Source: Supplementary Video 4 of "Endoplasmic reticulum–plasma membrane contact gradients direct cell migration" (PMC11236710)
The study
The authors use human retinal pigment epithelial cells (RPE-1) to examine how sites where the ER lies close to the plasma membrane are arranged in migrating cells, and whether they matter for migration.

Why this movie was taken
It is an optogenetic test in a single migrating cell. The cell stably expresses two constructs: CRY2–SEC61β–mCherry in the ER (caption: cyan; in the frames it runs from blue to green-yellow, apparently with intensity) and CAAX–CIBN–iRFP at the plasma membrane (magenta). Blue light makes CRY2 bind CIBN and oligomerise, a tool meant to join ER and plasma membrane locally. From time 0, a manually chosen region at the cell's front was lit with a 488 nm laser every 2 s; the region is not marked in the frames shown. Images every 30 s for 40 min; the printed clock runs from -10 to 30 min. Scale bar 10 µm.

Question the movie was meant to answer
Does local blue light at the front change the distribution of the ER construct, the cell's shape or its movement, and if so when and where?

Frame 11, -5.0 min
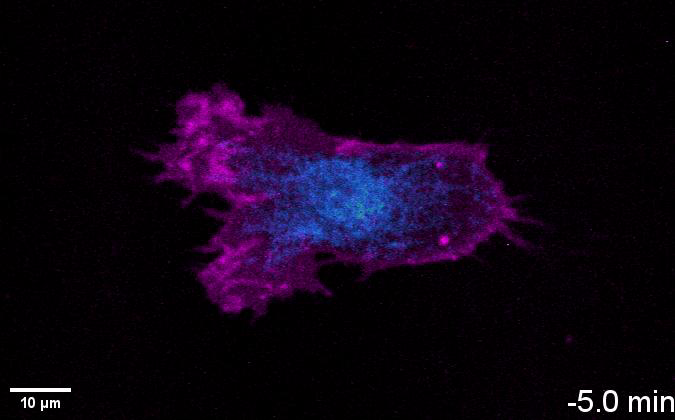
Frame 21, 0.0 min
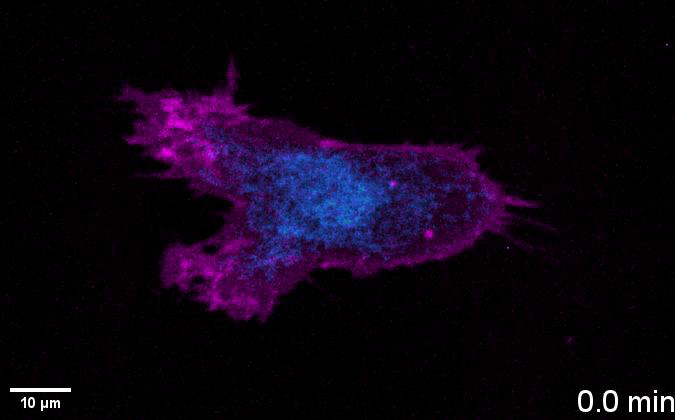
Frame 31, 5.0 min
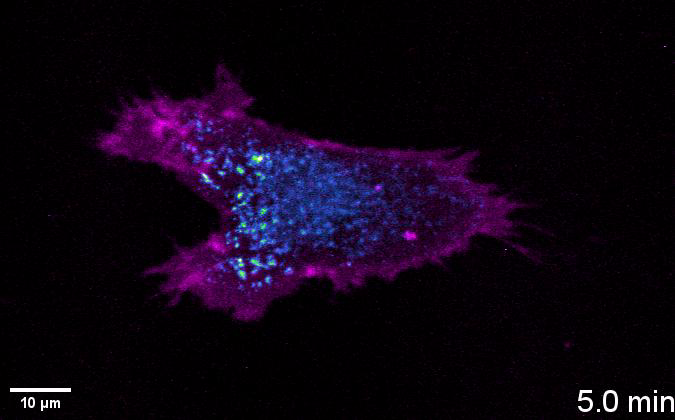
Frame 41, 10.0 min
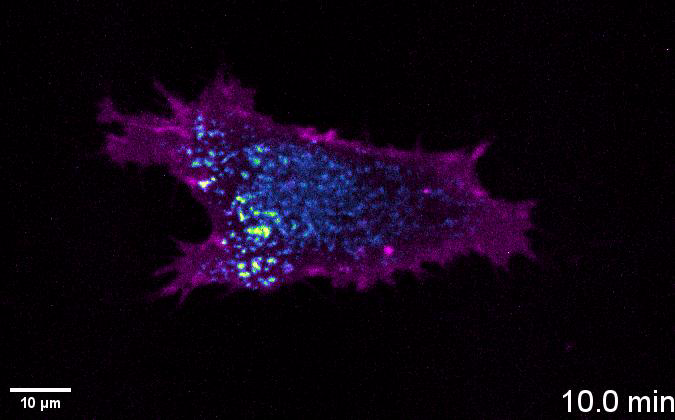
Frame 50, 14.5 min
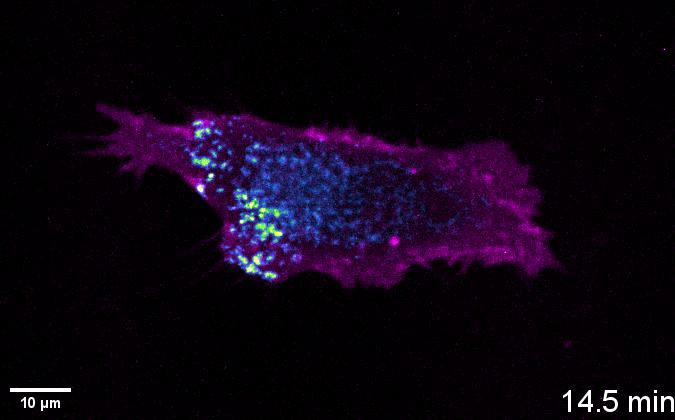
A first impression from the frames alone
One membrane vesicle reverses direction as the cell's polarity reverses. Seen: one bright vesicle can be followed through most of the movie. From about -5 min it drifts toward the original front and keeps doing so after light starts and after the leading tip peaks at 4 min. It turns around near 9 min and then moves back toward the new front until 30 min. By eye the excursion is roughly 10 µm each way, far more than the 1–2 µm return of the central ER. Substrate debris shows little drift along this axis. The turn falls within about a minute of the first rear spreading (8.5 min) and before the old lobes collapse. A fainter second vesicle also seems to move toward the original rear between about 8 and 10 min. Inference: an interior transport or flow axis, such as microtubules, motors or cortical and cytoplasmic flow, may switch when the new front starts, rather than when the old front fails or when ER clusters. The notes describe individual vesicle moves but not this full turnaround.

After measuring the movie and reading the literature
Inner vesicle turns around as cell reverses
In one crawling cell made to reverse by light, one bright internal vesicle travels about 11 µm toward the old front and about 10 µm back; a large round body beside it turns at about the same time but travels less, so the turn is shared by the cell interior, while its cause is untested.

The cause of this turnaround could not be tested: the movie has no microtubule, actin or centrosome label, and one lit cell is available. What is seen is one vesicle, in one cell, in one reversal.

That vesicle is real, single and does turn around. I linked it through frames 3-81 with no step above 13 pixels, and kymographs show one unbroken line. It moves 11.3 µm toward the old front by 9 min and 9.7 µm back by 29 min, while debris shifts 0.6 µm or less along this axis. Forward drift was under way about 8 min before the light.

Its turn, at 9.9 min (8.6-11.5), matches the new front's start at 9.3 min (8.6-9.8). But the lower old lobe was already withdrawing from about 7.4 min and the cell centroid turned at 6.7; only the upper lobe held until about 14. So the data do not separate 'new front starts' from 'old front fails'. The largest return step comes at 15-23 min, and the vesicle steps toward the old front again at 23-27 min.

Beside it lies a rimmed, ER-free dark disc, perhaps the base of the nucleus or a vacuole. It also turns, at 8.1 min (7.1-9.7), moving 6.7 µm forward and 3.3 back. The turn is therefore not special to vesicles. Vesicle and disc velocities correlate after debris correction (0.54 to 0.78), but within each phase the link is weak at lags of 1-3 min (0.04 to 0.35). They share a change of direction; close carrying is not shown. In two long periods the vesicle moves about four times as far as the disc, so it also has motion of its own.

The idea of one switch in transport direction meets contrary evidence. The fainter vesicle jumps back at 8-9.5 min, but its fitted change point is 3.3 min (1.7-6.0), well before the bright one. In the paper's natural reversal (video 6) the nucleus turns with the cell, yet neither of two tracked vesicles makes the excursion.

The paper does not mention the vesicle. Figure 2b shows it and the disc unmarked, with the lit box to their left; Figure 4 and Extended Data Figs 3 and 7 do not treat it. A reviewer asked whether the nucleus or microtubule centre switches with the gradient. In the same cell line, redirected Golgi traffic follows protrusion by about 19 min (PMC8963884). What remains new is one vesicle and one disc followed through one light-induced reversal: a sound observation of modest interest.

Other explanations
1. Polarity-linked switch of a transport axis (the first reader's idea), about 0.15. For: the bright vesicle's turn matches new-front onset within error. Against: of 2 vesicles, only 1 has a change point there; the faint one is at 3.3 min (1.7-6.0). The turn in excess of the disc is poorly timed (10.5 min, 7.5-13.8). The bright vesicle runs toward the old front again at 23-27 min. A lower spot turns at about 6-8 min and briefly runs forward again at 15-18. 0 of 2 vesicles in video 6 do it.
2. Ordinary bidirectional motor runs that happen to match, about 0.3. For: bursts, pauses, the counter-run, weak within-phase coupling to the disc, unmatched second vesicle. Against: the disc shares the turn.
3. Stage drift or tracking swap, under 0.05: debris 0.6 µm or less along the axis at the compared times; continuous track.
4. Direct effect of light on the vesicle: unlikely. In Fig. 2b the lit box lies left of the vesicle at 5-30 min, and forward motion began before light. Box position between printed times is unknown.

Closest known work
Nearest: PMC8963884 (opened, passages). RPE-1 cells; protrusion precedes redirection of Rab6 vesicle traffic by 19 ± 11 min; local Cdc42 light turns the nucleus-Golgi axis over hours. Same: cell line, and interior transport linked to protrusion. Differs: Golgi-derived cargo measured as population traffic. What is left as new: the track of one large CAAX vesicle and an ER-free disc through one light-induced reversal, with the turn close to new-front onset.
PMC8595366 (opened, passages): light-driven reversal of neutrophil-like cells is multi-step; movement flips before Cdc42 polarity. No interior organelle tracks in the passages read.
PMC10662051 (abstract only): vesicles with dynein and kinesin reverse without regulators, so a single turn needs no cell-wide switch.
PMC11094012 (abstract only): review of organelle positioning.

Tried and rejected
First greedy tracker for the faint vesicle jumped to background after 9 min; a linked track in a wide window was caught by the upper cell edge; both replaced. Two dim spots near x 347-362 were too weak after about 20 min. ER flow by band showed no sharp spatial switch and is partly jitter. My earlier use of the raw vesicle-disc correlation (0.60, 0.76) as evidence of carriage is narrowed: it survives debris correction but not splitting by phase. My earlier claim that both vesicles turn near 9 min is withdrawn: the faint one's change point is 3.3 min. Video 2 (12-min interval) and video 3 (3D) not opened. Eight searches returned no paper on a single vesicle turning during migration reversal.

